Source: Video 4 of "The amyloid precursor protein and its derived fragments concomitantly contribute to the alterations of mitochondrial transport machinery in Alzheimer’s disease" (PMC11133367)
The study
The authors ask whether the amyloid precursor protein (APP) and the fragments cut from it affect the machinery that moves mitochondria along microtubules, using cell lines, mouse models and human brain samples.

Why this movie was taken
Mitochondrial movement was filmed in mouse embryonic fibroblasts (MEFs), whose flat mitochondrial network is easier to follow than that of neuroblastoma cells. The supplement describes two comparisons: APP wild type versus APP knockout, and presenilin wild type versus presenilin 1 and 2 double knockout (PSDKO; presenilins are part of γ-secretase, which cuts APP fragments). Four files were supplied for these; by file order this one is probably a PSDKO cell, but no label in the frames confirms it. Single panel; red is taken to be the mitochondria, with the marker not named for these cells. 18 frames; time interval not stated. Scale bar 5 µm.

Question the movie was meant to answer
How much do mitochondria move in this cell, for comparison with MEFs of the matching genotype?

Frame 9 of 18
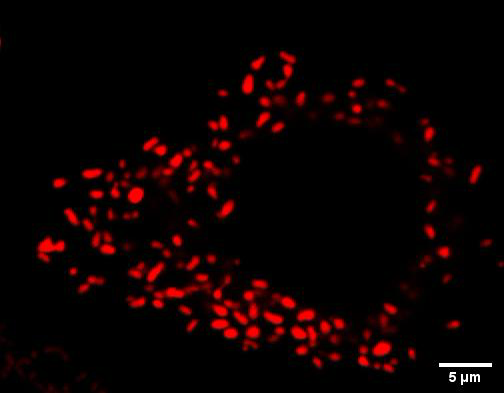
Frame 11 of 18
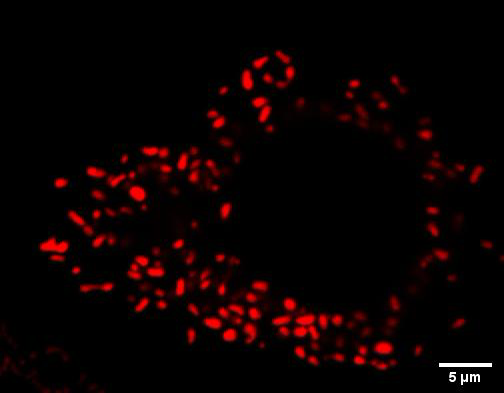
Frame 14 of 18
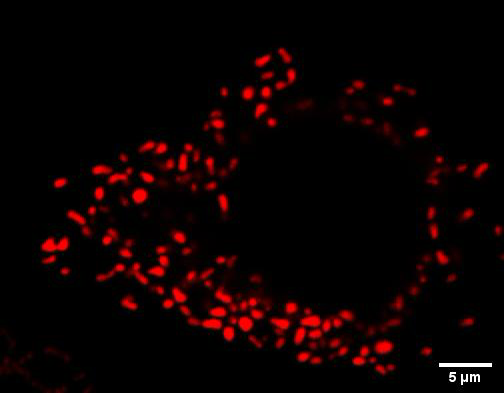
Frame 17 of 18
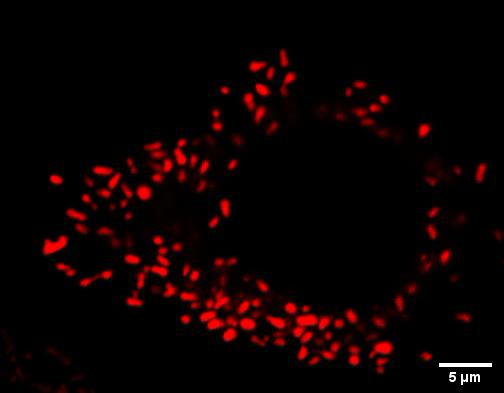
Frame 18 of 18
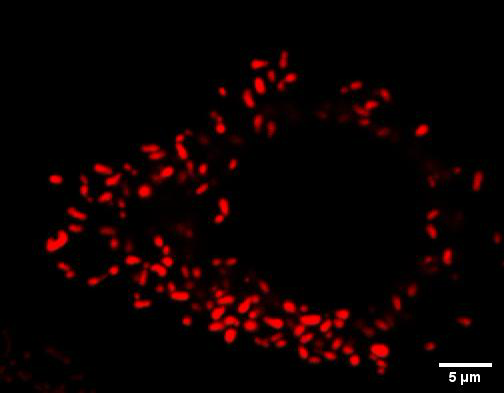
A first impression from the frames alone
Dumbbell mitochondrion reverses repeatedly, led each time by the end facing the direction of travel. Two bodies that first ran outward side by side meet end to end around frames 9-10. By frame 11 they are joined by a thin bridge about 2 µm long. The joined body then moves inward (frames 11-14), outward (14-17) and inward again (17-18). In the two longer runs the front end leads and the rear follows, so the load seems to be pulled from the front rather than pushed. A simple reading is that each end engages its own motors and the bridge transmits force. Active motors could switch between ends, or opposing motors could be biased toward opposite poles. Kinesin and dynein driving opposite directions is established; the end-specific arrangement is a guess. The bridge persists for at least seven intervals without breaking, so it is unlikely to be a fission neck caught just before scission.

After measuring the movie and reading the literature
Dumbbell mitochondrion shuttles, but neither end consistently leads
In one mouse fibroblast, two small mitochondria came into contact, straightened into a thin-necked dumbbell and moved back and forth almost as one piece, and the front end out-moved the rear in only two of eight steps.

This is one mitochondrial object in one fibroblast, probably but not certainly lacking both presenilins. The dumbbell and its two reversals are real. The claim that the front end leads each time did not hold: the front clearly out-moves the rear in 2 of 8 steps, the rear clearly out-moves the front in 2, and 4 are undecided. Outer contour tips agree on the main steps. In the first step after the two reversals a clear front lead appears in 0 of 2. A rod lying along its path always has one end in front, so appearance alone cannot show pulling.

The history also needs correcting. Two separate bodies in frames 2-3 are connected from frame 4 on, over a wide range of thresholds. Area and signal then stay steady and close to the two-body sum. What happens at frames 9-10 is that a folded or overlapping pair straightens. Afterwards the end centres lie 1.83-2.14 µm apart, with a neck near the optical limit.

The pair moves inward over frames 10-14, outward over 14-17 and inward in the last step, with sideways steps of up to about 0.6 µm. Field drift is below a pixel, and 4-10 neighbours per step do not follow: their median has the same sign in 2 of 8 steps and is always smaller. Stage motion and shared flow are therefore poor explanations. 

The neck dims unevenly, from 0.53 to 0.22 of the dimmer end. Focus or rotation could contribute, but a slowly forming fission site cannot be dismissed, especially as eight intervals may last only about eight seconds.

The best explanation, about 65% likely, is ordinary two-way transport of a joined pair as one load, with direction switched for the whole organelle. Motors, tracks, matrix continuity and which end starts first within an interval were not tested and cannot be here. Carriage by a single moving microtubule remains possible; such lateral coupling is published.

None of the three other movies shows a shuttling dumbbell; one shows a brief thin bridge. Their networks are mostly tubular, so absence means little.

The source paper gives motile fractions (Suppl. Fig. 1) and MEF blots (Figs 2 and 4), nothing on this behaviour in the passages read. The nearest opened paper tracked both tips of rod-like mitochondria and found the rear faster in retrograde runs; kinesin-1 at the leading end is known in worm axons. What is left as new is only the combination of joining, straightening and shuttling in one object, so interest is low.

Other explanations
1. Pulling by motors at whichever end is in front (first reader). For: front gains at 10-11 and 15-16 by both measures. Against: rear gains at 12-14, no clear front lead in the first step after either reversal, 2 of 8 overall. Not excluded at higher time resolution. Likelihood 0.1.
2. Passive carriage by a moving microtubule, or local flow. For: sideways steps up to 0.58 µm; microtubule jitter is passed to mitochondria in PMC10008531. Against shared flow: neighbours do not follow. One moving microtubule remains open. Likelihood 0.15.
3. Two tethered organelles rather than one fused one: undecidable here; compatible with any motion rival.
4. Slowly forming fission site: for, the neck ratio falls 0.53 to 0.22; against, no break by frame 18. Eight intervals may be only about 8 s, so the first reader's dismissal of fission is too strong. Also compatible with the motion rivals.
5. Artefact of drift, focus, compression or repeated frames: drift <1 px, signal steady, every frame differs from the next. About 0.02. Focus or rotation could still alter neck brightness. About 0.08 left for causes not listed.

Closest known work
Nearest opened: PMC6013701 (passages). Leading and rear tips of rod-like mitochondria tracked in Xenopus melanophores; ~80% retract in retrograde runs, rear tip ~30% faster; length mostly kept in anterograde runs. Same: tip-by-tip motion and length change; our rear catch-up at 12-14 on an inward run resembles it. Differs: 75 organelles with known microtubule polarity there, one here; no newly joined necked pair in the passages read. Left as new: only the combination in one object of joining, straightening and shuttling.
PMC10369933 (passages): kinesin-1 and RIC-7 at the leading end of anterograde mitochondria in C. elegans axons; so motors at one pole are in print for one direction. No dynein at the opposite end in the passages read.
PMC7478960 (passages): KIF5B-driven thin mitochondrial tubules extend, retract and fuse; there a tubule is drawn out of a mitochondrion.
PMC3359327 (passages): fusion and fission sequences in HeLa and MEFs; no transport of a joined pair in the passages read.
PMC10008531 (passages): lateral motion shared with microtubules.
PMC10011603, PMC8319186 (abstracts only): TRAKs co-ordinate kinesin and dynein.
PMC2771091 not available.

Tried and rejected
Automated front-versus-rear test on isolated elongated objects: main 7 of 20 moves front > rear, others 3 of 4 and 4 of 9 (one movie gave none). It lost the target in several frames and skeleton ends jump, so it is not used as evidence, though it does not favour front-leading either. Necked detections 89 of 160 in the main movie, 3 of 47, 8 of 99 and 6 of 74 in the others: detections, not independent objects. Half-to-half signal ratio as matrix exchange: 0.91-1.68, set by overlap and the cut, uninformative. Registration with the burned-in bar included gave a false 3.7 px shift at frames 16-17, absent with the bar masked. Contour tips at threshold 30 fail at frame 14 by merging a neighbour.

